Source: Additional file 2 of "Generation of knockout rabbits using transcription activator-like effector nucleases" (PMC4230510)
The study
A step-by-step protocol for gene editing in New Zealand white rabbits. Paired mRNAs encoding TALENs (designer nucleases that cut a chosen DNA sequence) are injected into fertilised oocytes flushed from the oviducts of donor females 18-20 hours after hCG injection.

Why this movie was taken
It illustrates the embryo microinjection step. Pronuclear-stage embryos sit in a droplet of manipulation medium under mineral oil on an inverted microscope. The blunt, wide pipette (left) is the holding pipette; the fine, pointed one (right) is the injection pipette, loaded with mRNA solution (the two mRNAs mixed 1:1 from 50 ng/μl stocks; intended dose 5-10 pl per embryo). The zona pellucida surrounds the embryo; the perivitelline space lies between it and the cell membrane. Single panel, transmitted light, greyscale, no fluorescent marker described; the scattered red pixels are not explained in the paper. Time interval and scale bar are not given, nor is the number of embryos shown.

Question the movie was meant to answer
How are the pipettes and embryo handled during injection, where does the injection pipette tip go, and does the embryo's appearance change?

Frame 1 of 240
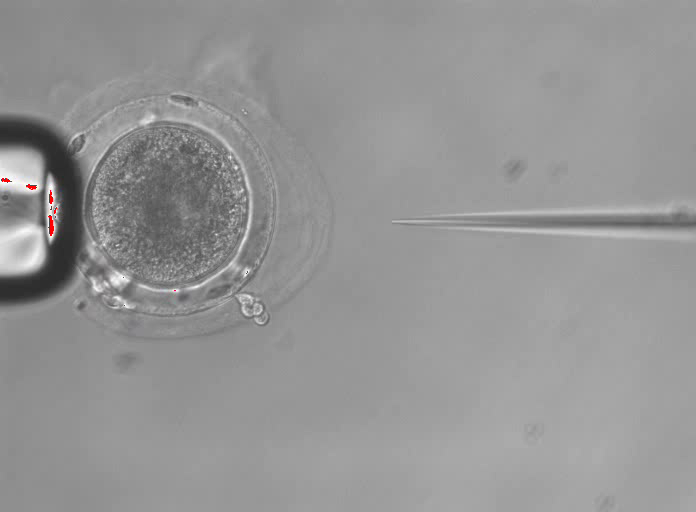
A rabbit zygote, flushed from the oviduct at the one-cell stage, is held against the holding pipette and not yet pierced; the injection needle still lies in open medium. Its cytoplasm is a tightly packed, granular sphere, the texture probably coming from lipid droplets, vesicles and other organelles that scatter light. A slightly paler central area could mark pronuclei, but I cannot resolve their envelopes, and no polar body is clear. The cell nearly fills its thick zona pellucida, leaving little perivitelline space. Faint layers outside the zona fit the mucin coat that the rabbit oviduct is known to deposit, and the flattened cells at the zona surface are probably leftover cumulus cells.

Injected TALEN mRNA needs only the zygote's ribosomes: in other work, the translated nucleases enter the nuclei, pair across the target and cut both DNA strands, and error-prone repair leaves small insertions or deletions. Delivery to the cytoplasm can therefore suffice, and early editing reaches more of the animal's cells. None of that is visible here. The film can test whether the needle crosses coat, zona and plasma membrane, how far these yield, and whether the cell reseals. For now the smooth, round outline and evenly filled cytoplasm indicate an intact membrane.

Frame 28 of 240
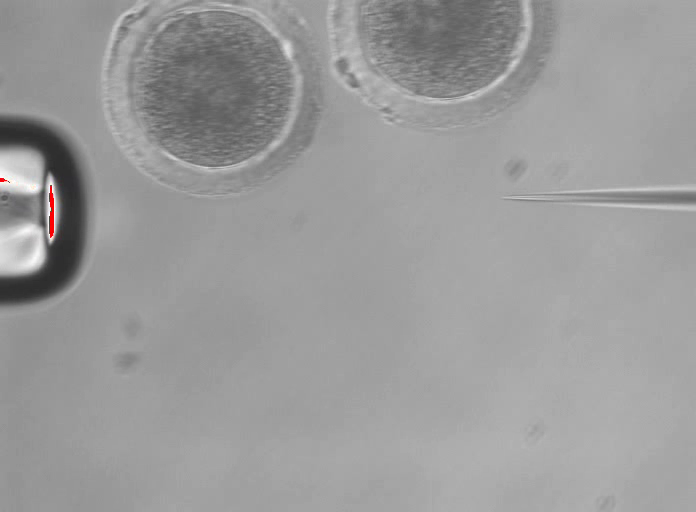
The first zygote lets the needle deep into its outline and keeps its contents. The tip first stops within the presumed mucin coat, short of the zona, and backs out. On the second approach it crosses coat and zona, and markings along the shaft place it near the middle of the cell, where it stays briefly. The cell margin dents locally around the shaft, so the elastic membrane is loaded; unbroken membrane could still wrap the tip, and mRNA release is not visible. A dark perivitelline rim is present only while the needle is in, with a focus change.

After withdrawal the zygote is round and evenly granular with no leak. If the membrane was pierced, it probably resealed quickly; in other cells, calcium-dependent exocytosis closes such wounds (PMC3413670). A 5-10 pl dose would be only about 1% of a rabbit zygote's volume, so an unchanged outline cannot rule out injection.

The needle then returns along the coat and the zygote leaves the pipette in a rolling blur. It comes to rest below, its adhering cells turned round with it, and drifts out of view unlysed. Now two other zygotes, blurred by motion, are being brought in, round, uncleaved and with a fainter outer coat.

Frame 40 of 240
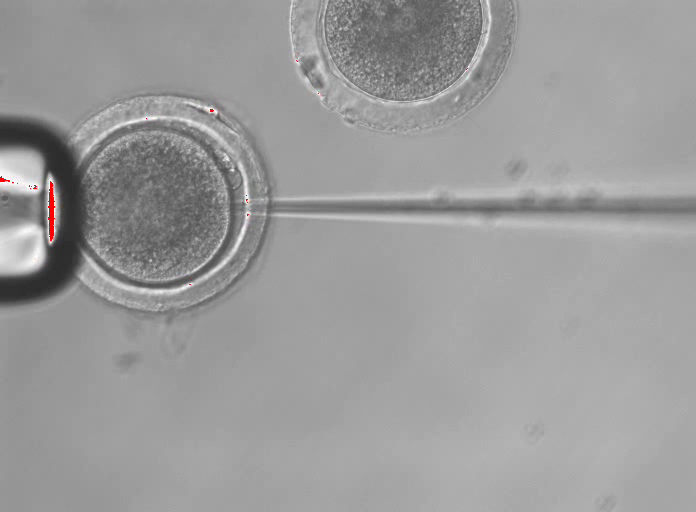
The second zygote is held by suction while the needle crosses its zona and reaches the middle of the cell, and its membrane shows no lasting inward cone. The visible tip fades at the inner zona face, but the markings on the shaft place it slightly past the cell's centre and then at it. Whether the elastic membrane broke or folded around the tip cannot be told. mRNA release is not visible: the cytoplasm shows no clearing or swelling.

The cell lies toward the holding pipette, with a crescent of perivitelline space facing the needle. Small, clear bodies there are probably polar body material, which would fit completed meiosis, but I cannot count two or confirm pronuclei. With the needle in, the space looks wider and darker all round, as in the first zygote. A focus shift at the same moment probably explains it, since the needle can lift or tilt the embryo; fluid released beneath the zona or slight cell shrinkage are less likely.

No broad layer is clear outside the sharply focused zona, which favours less mucin than on the first zygote.

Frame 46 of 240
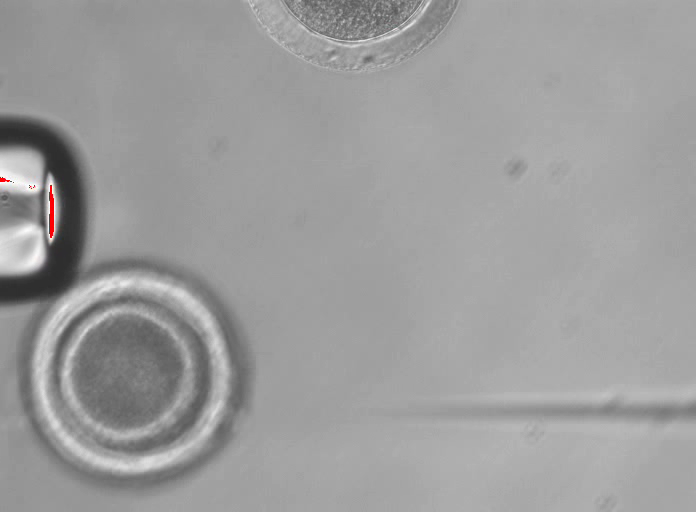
The second zygote withstands needle withdrawal and removal from the holding pipette without visible lysis, so its plasma membrane has probably resealed if it was pierced. Once the needle is out, the cytoplasm stays granular and contained, with no material spilling into the perivitelline space. The zona shows no open needle track and no lasting dent from the holding pipette, which fits an elastic glycoprotein gel.

The needle then comes back along the outside of the coat and travels with the zygote as it moves off the pipette, so a sideways stroke probably frees it, with suction perhaps eased. During this push the presumed polar body material and a speck on the zona turn by about the same angle, roughly 20 degrees, so cell and coat rotate together.

The wider, darker perivitelline space narrows when the needle is out and focus returns, then reappears as the freed zygote leaves focus, so it is largely optical and not evidence of shrinkage or released fluid. The smaller-looking, smoother cell has the same explanation. Survival this soon says nothing about mRNA translation or TALEN cutting.

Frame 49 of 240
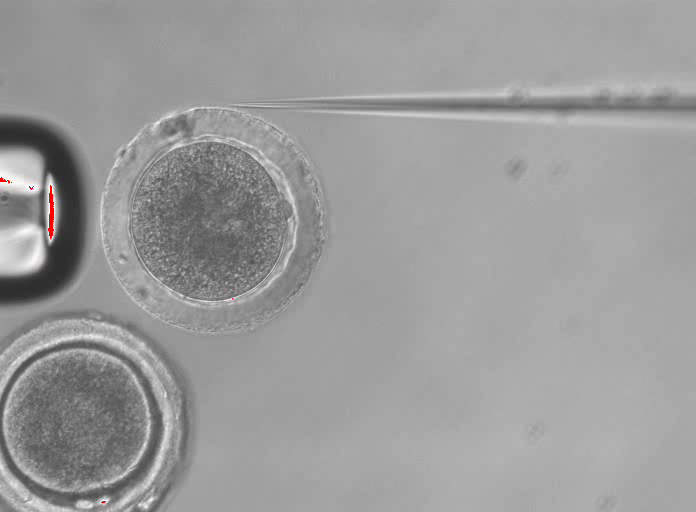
The second zygote still shows no sign of lysis after release: its cytoplasm stays evenly granular, and nothing spills into the perivitelline space as focus partly returns. This supports an intact or resealed membrane.

A third zygote, probably the partner brought in earlier, is now being positioned. The needle lies along the outer edge of its zona without denting or crossing it, so this is apparently not an injection. As it arrives, the zona inclusions and a small granular bump at the cell margin turn a little in the same direction, so cell and coat rotate together. The needle probably nudges it round, although medium flow could contribute.

The bump is probably a polar body pressed under the zona, but a cytoplasmic protrusion would look similar. Smoother patches in the central cytoplasm may be pronuclei pushing organelles aside; no envelope is resolved. The dark inclusions could be trapped sperm or cumulus remnants.

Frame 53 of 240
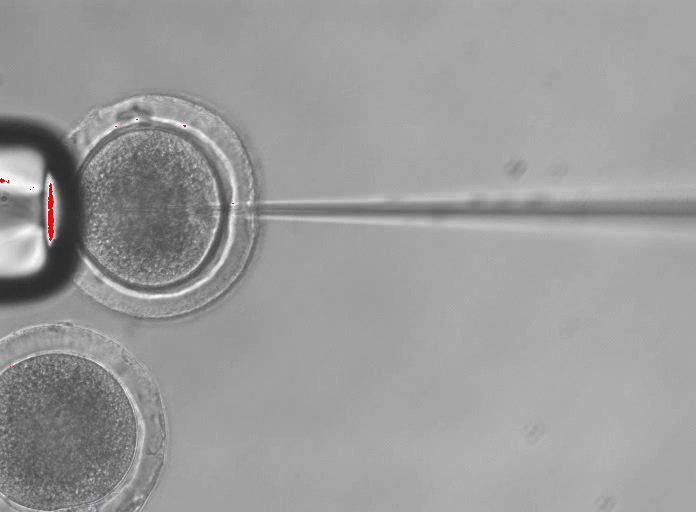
The third zygote, now anchored by suction, lets the needle through its zona with no lasting change in the outer outline, so this thick glycoprotein shell yields at the puncture point. Before contact, its central cytoplasm shows small rounded, ring-like bodies among paler patches, the best hint so far of pronuclei or their nucleoli, although no envelope is resolved. The needle backs off, realigns and touches the coat before crossing. A faint streak then continues past the cell margin, and markings on the shaft place the tip beyond the centre, about four-fifths of the way across. Unbroken membrane could still be folded around it.

Beside the entry, the cytoplasm shows a small paler, disturbed patch. In other rabbit work, solution streaming from the capillary disturbs the cytoplasm and is taken as the sign of delivery (PMC3113902), but local membrane indentation or the polar body pushed over the cell would look similar here. Just before entry, the bump separated into a lens-shaped body between cell and zona, favouring a polar body over a cytoplasmic protrusion.

The perivitelline space darkens again, but only around this zygote, probably because the needle moves it out of focus. The second zygote looks intact.

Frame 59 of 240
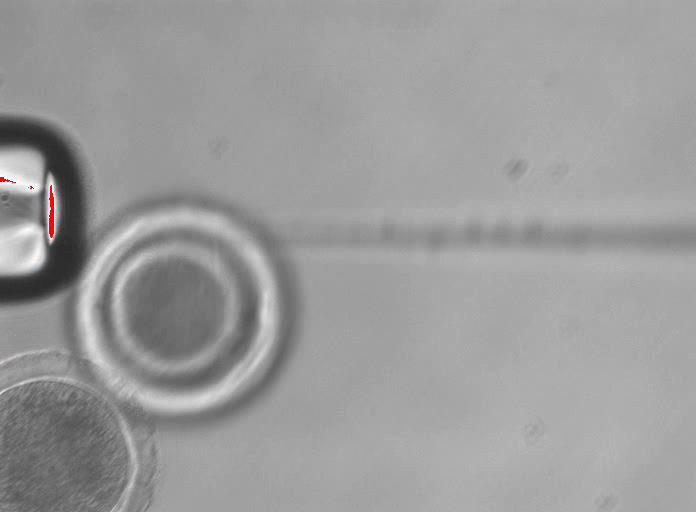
The third zygote tolerates the needle deep inside its outline, then keeps its contents when the needle leaves. After the first thrust the tip is drawn back to about two-thirds of the way across and held there, still past the centre, until withdrawal. A deep thrust followed by a partial retreat would help break an elastic membrane before delivery; cytoplasmic delivery is enough for mRNA. No flow or swelling is visible, so release remains unproven.

After withdrawal, a small notch with slightly disturbed granules remains at the entry site on the cell margin. It is probably a healing membrane wound or a lingering dimple. No cytoplasm spills through it, and the zona closes without an open channel, which favours rapid resealing. The paler patch beside the entry fades while the needle is still in, so it was probably transient indentation or dispersing fluid.

The dark perivitelline rim outlasts the needle, so needle tilt is not its only possible cause; a different embryo height or retained fluid remains possible. The needle then returns and moves with the zygote as it leaves the pipette and comes to lie against the second one, too defocused to judge its membrane or volume.

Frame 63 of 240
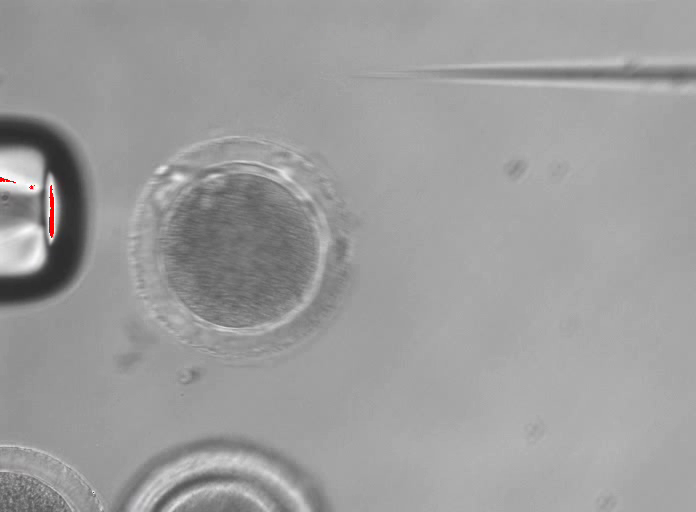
The third zygote stays round and granular after release, with no cytoplasm seen spilling out, consistent with an intact or resealed membrane. Its entry notch cannot be resolved while it is defocused. Its cell outline broadens and the dark rim narrows before any recovery interval is obvious, while the second zygote beside it remains sharply focused. This favours a height difference over retained fluid as the cause of that rim.

Another uncleaved zygote, apparently a fourth, now comes near the holding pipette, neither held nor injected. Its cytoplasm sits slightly off-centre, leaving a perivitelline crescent that contains clear bodies. These are probably polar body material or fragments, but I cannot count intact polar bodies or confirm pronuclei. The bodies and a mark on the zona swing about the cell by a similar angle, so coat and cell turn together. The needle is clear of the zona once visible, so medium flow is a likely cause, though brief contact could have been missed.

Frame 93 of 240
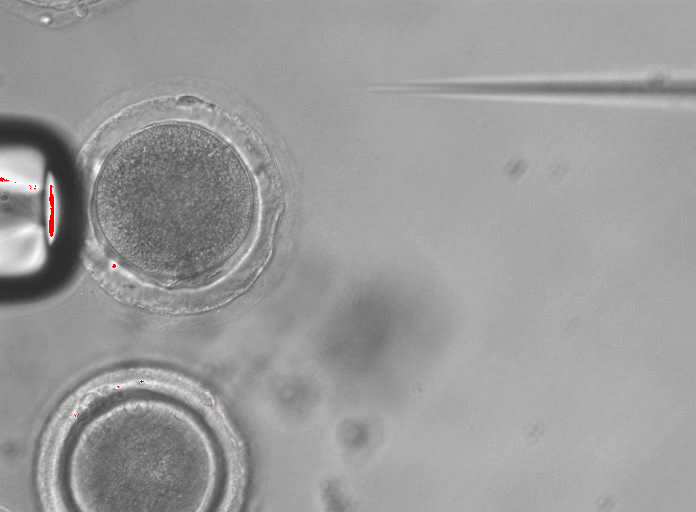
The fourth zygote withstands two needle passages and shows no visible leak. The needle enters near the equator, opposite the presumed polar body material, and a fine streak runs well past the cell's centre. Markings on the shaft put the tip about three-quarters of the way across before it is drawn back and out. On the second entry it goes about four-fifths across, retreats to mid-cell and is held there. A repeat at nearly the same site could mean that the elastic membrane had folded around the tip without breaking, or that more mRNA was wanted. Neither delivery nor swelling is visible.

After the second withdrawal, a fine straight line runs inward from the entry site toward the centre with no needle present. It is probably a closing needle track or a collapsing membrane fold; nothing like it followed the first passage, so the second more likely breached the membrane.

The dark perivitelline rim appears with each entry and fades in between, while the neighbours stay focused, which favours needle-induced displacement over retained fluid.

On release, with the needle beside its coat, this zygote is too defocused to judge. The refractile spheres outside its coat are probably oil or air, not leaked cytoplasm. Apparently another zygote is now held, with the needle clear. Faint outer layers suggest residual mucin, and a flat body under its zona is probably a polar body.

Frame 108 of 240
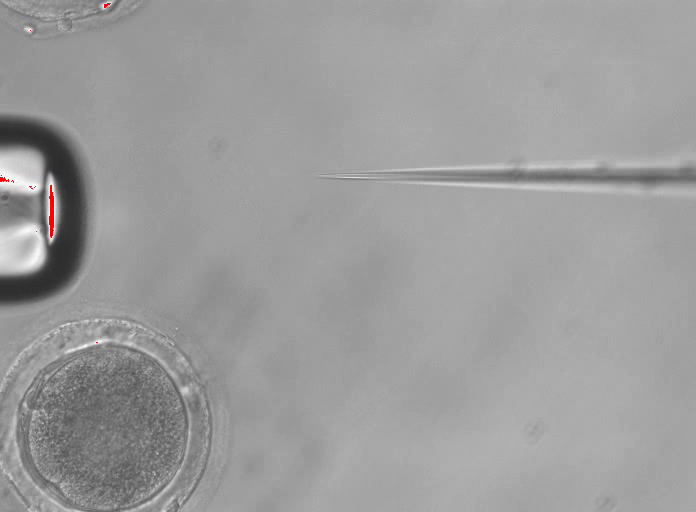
The fifth zygote takes the needle to about the middle of the cell and keeps its contents. The tip touches the outer coat, crosses the zona near the equator, and is then lost against the granules; markings on the shaft place it slightly past the centre at first and about halfway across as it is held. Cytoplasmic delivery is therefore as plausible as in earlier zygotes, although intact membrane could still wrap the tip, and no swelling or clearing marks mRNA release. After withdrawal, the margin facing the entry is flattened, probably a relaxing dimple, with no leak and no open zona channel.

The needle returns along the coat and the zygote starts to move in a blur, so the stroke probably pushes it off the pipette. What is apparently the same zygote then lies below, round and evenly granular. Its presumed polar body has moved from the lower margin to the side, which fits rolling.

The zygote that had lain below, probably the fourth, loses its dark rim as it comes into focus, untouched by the needle. It looks round and unlysed, so it probably tolerated both passages. This supports an effect of embryo height rather than a true change in perivitelline space.

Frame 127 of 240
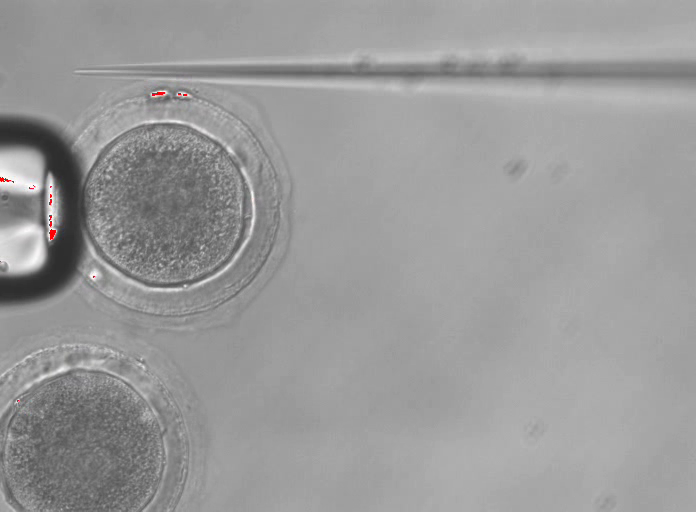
Another zygote, apparently the sixth, takes the needle through its coat and well inside its cell outline, then keeps its contents. While it is brought to the holding pipette the needle lies along its coat, so a push probably helps seat it alongside suction. The tip then goes about three-quarters of the way across and is drawn back to near mid-cell, the same thrust and partial retreat as in the third and fourth zygotes. Cytoplasmic delivery is plausible, though intact membrane could still be folded around the tip. No swelling or clearing marks mRNA release.

The cell margin dents around the shaft while the needle is in, and a tiny line or notch remains afterwards. This is probably a relaxing dimple or healing wound, but a slim gap and fine line on that side preceded entry, so some of it may be normal contour. No granules spill out and the zona closes, consistent with an intact or resealed membrane.

The dark rim begins faintly once the embryo is held, deepens with the needle and fades partly after withdrawal, while the untouched neighbour is unchanged. Holding height therefore probably contributes alongside displacement by the needle.

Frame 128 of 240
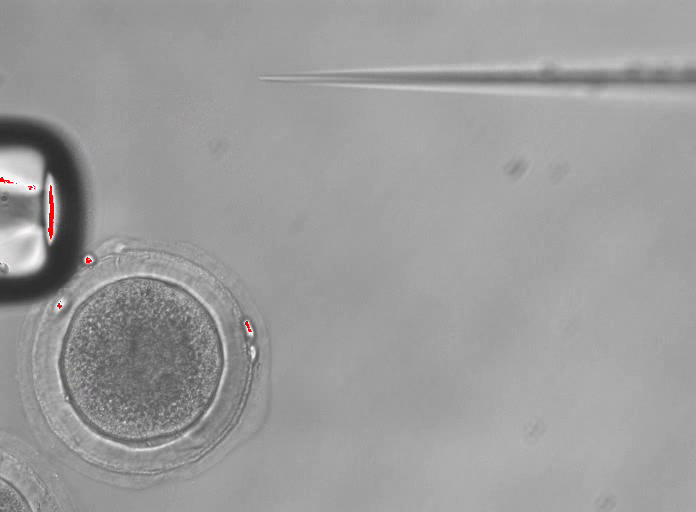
The sixth zygote keeps its contents as it leaves the holding pipette, and it rolls as one unit. The zona inclusion, the bodies on the coat and a bead at the cell margin all turn about a quarter-turn in the same direction, so cell and zona show no visible slippage. The embryo moves about as far as its rim turns, which suggests rolling against the pipette. The needle lay along its coat beforehand and probably pushed it off, although released suction could contribute.

The tiny line I noted at the entry side turns by the same angle and now lies at the lower margin. It therefore belongs to the embryo, but since a similar line preceded entry, it need not be a wound.

The cell is round, unchanged in diameter and evenly granular, with no spilled material, consistent with an intact or resealed membrane. A faint smoother patch in the cytoplasm could be a pronucleus, but no envelope is resolved.

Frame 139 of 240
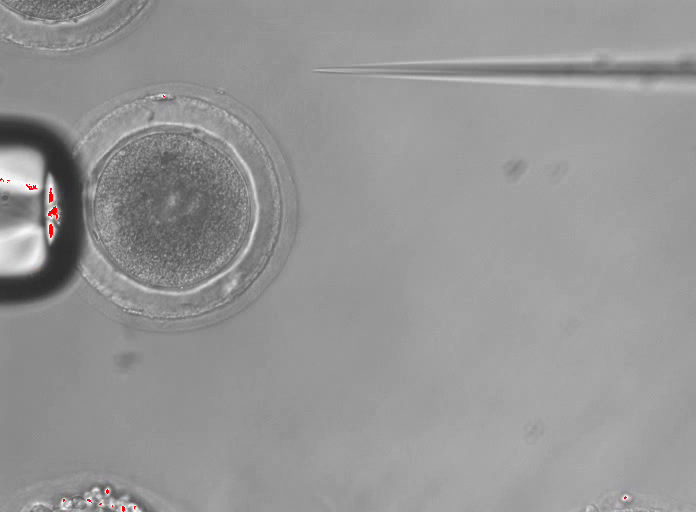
A seventh zygote, apparently untreated, is now held by suction, and its central cytoplasm hints at pronuclei about as well as the third zygote's did. Paler patches around a small bright spot interrupt the dense granules, as expected if nuclei exclude organelles. The spot was already visible before capture and probably belongs to the same cell, which favours an internal structure, although I cannot resolve an envelope or count two pronuclei. A flattened dark body beneath the zona may be a polar body.

This zygote's inner margin looks slightly faceted before any needle contact, so mild flattening after entry is weak evidence of wounding. Suction also produces no dark rim here, so holding alone does not explain the rim.

The sixth zygote has gone from view, with the needle last seen beside the blurred edge of an embryo, probably this one, being moved away; its recovery cannot be followed. The needle lies near the seventh as it is brought in. Among the newly visible embryos, one carries a cluster of refractile granules, possibly fragmentation or adhering cumulus cells; its cause and injection history are unknown.

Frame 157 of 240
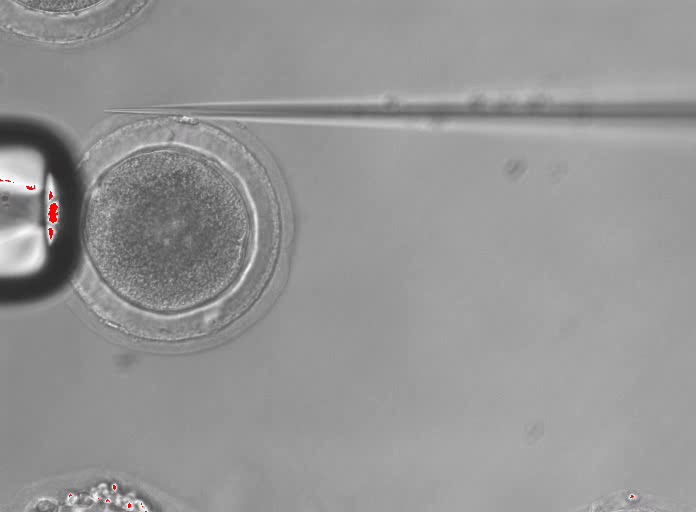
The seventh zygote yields to the needle at its equator and keeps its contents, with a small mark left where it was pushed in. The tip crosses the outer layer and zona. The cell margin then dents inward around the thicker shaft, so the elastic membrane is clearly loaded. The tip itself is lost among the granules, but markings on the shaft place it slightly past the cell's centre, near the pale patches. Piercing and mRNA release remain unproven.

After withdrawal, a short line runs inward from the margin at the entry site, and a fine curved line persists just inside it. I saw nothing like either there before entry, which makes a relaxing dimple or resealing wound more likely than in the sixth zygote. No granules spill, and the zona shows no open channel. The pale central patches and spot persist, so if they mark pronuclei, these were not visibly disrupted.

The dark rim comes and goes with the needle while suction continues, again implicating needle-induced displacement.

The needle now presses the coat sideways, and the embryo slides and rolls slightly against the pipette, zona inclusions turning together. The cell's outline is only 1-2% wider than before entry, within what focus or orientation could produce.

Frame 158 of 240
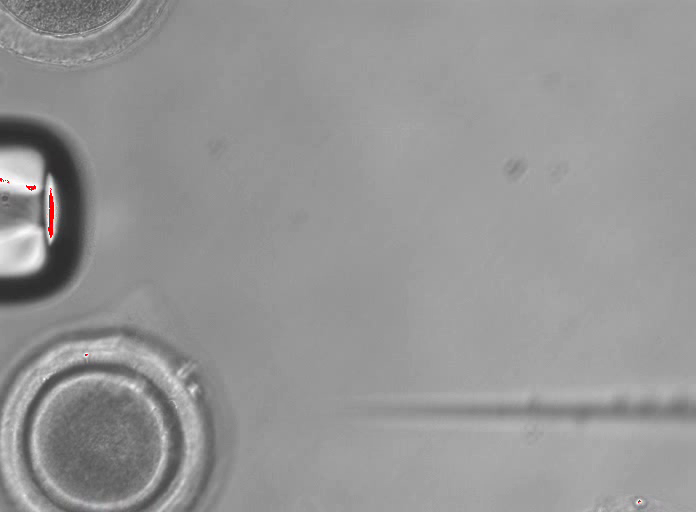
The zygote now lying below the empty holding pipette, probably the released seventh, remains a single cell with its contents inside an unbroken outline. No granules lie in the perivitelline space, so there is no sign of lysis, consistent with an intact or resealed membrane. I cannot follow the transfer itself, however, and neither the entry mark nor the central pale patches can be recognised at this focus.

The cell looks about one-sixth narrower, while the zona is nearly the same size. Real shrinkage on that scale would mean losing roughly 40% of its volume almost at once, which is implausible without collapse, so defocus is much likelier. The dark rim is present with neither suction nor needle contact, so embryo height alone can produce it; the needle is one way of changing that height.

The faint outer coat rises to a blunt peak toward the pipette, above a slight corner in the zona outline. Soft, sticky mucin was probably drawn out there during release, although it could be a pre-existing irregularity.

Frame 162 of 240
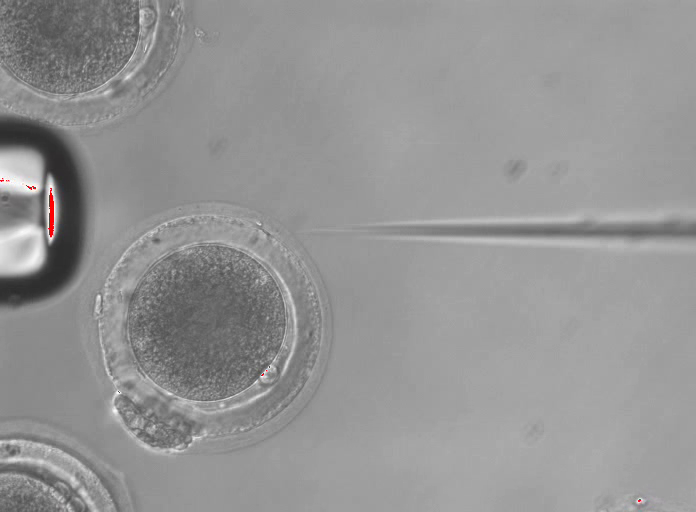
An apparently new, uncleaved zygote is being brought toward the holding pipette, still neither held nor pierced. As it slides closer, its attached cell cluster, a mark on its coat and a body at the cell margin all turn about 20 degrees in the same direction, so cell and zona again move as a unit. The needle lies beside its coat and moves the same way, so it probably nudges this zygote, though flow could help.

The cluster sits outside the zona, within or against the faint outer layer, probably cumulus cells caught under oviduct mucin. This zygote arrived from the side opposite the embryo I noted with refractile granules, which lay where released zygotes are sent, so they are probably different embryos and the nature of those granules stays open.

The rounded body in the perivitelline crescent is probably a polar body; only one is clear. Granules look finer in the cell's centre, but no pronuclear envelope is resolved. The zygote below, probably the seventh, remains in view at the edge, partly refocused, with rounded bodies in its perivitelline space and no spilled granules, although its entry site cannot be recognised.

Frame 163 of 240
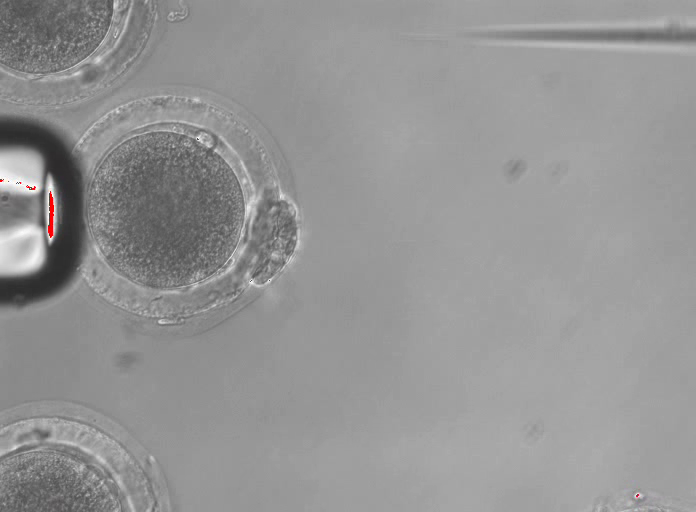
The zygote with the attached cell cluster rolls about 100 degrees and comes to rest against the holding pipette, still uninjected. Its presumed polar body, the cluster and the mark on the coat all turn through nearly the same angle, so cell and zona rotate together even in this large turn. The needle, previously beside the coat, now lies well clear in the direction the embryo moved. A stroke along the coat would produce this roll, but the neighbours also shift, so medium flow or contact between coats probably contributed.

The turn carries the polar body away from the mouth of the pipette and the needle's usual equatorial path, but brings the cluster close to that path, so this may not be the final orientation. The faint outer layer runs straight from the coat to the cluster's edge, supporting cumulus cells caught in residual mucin. The cell stays round and granular, with a finer-textured centre but no resolvable pronuclear envelope; suction is not yet certain.

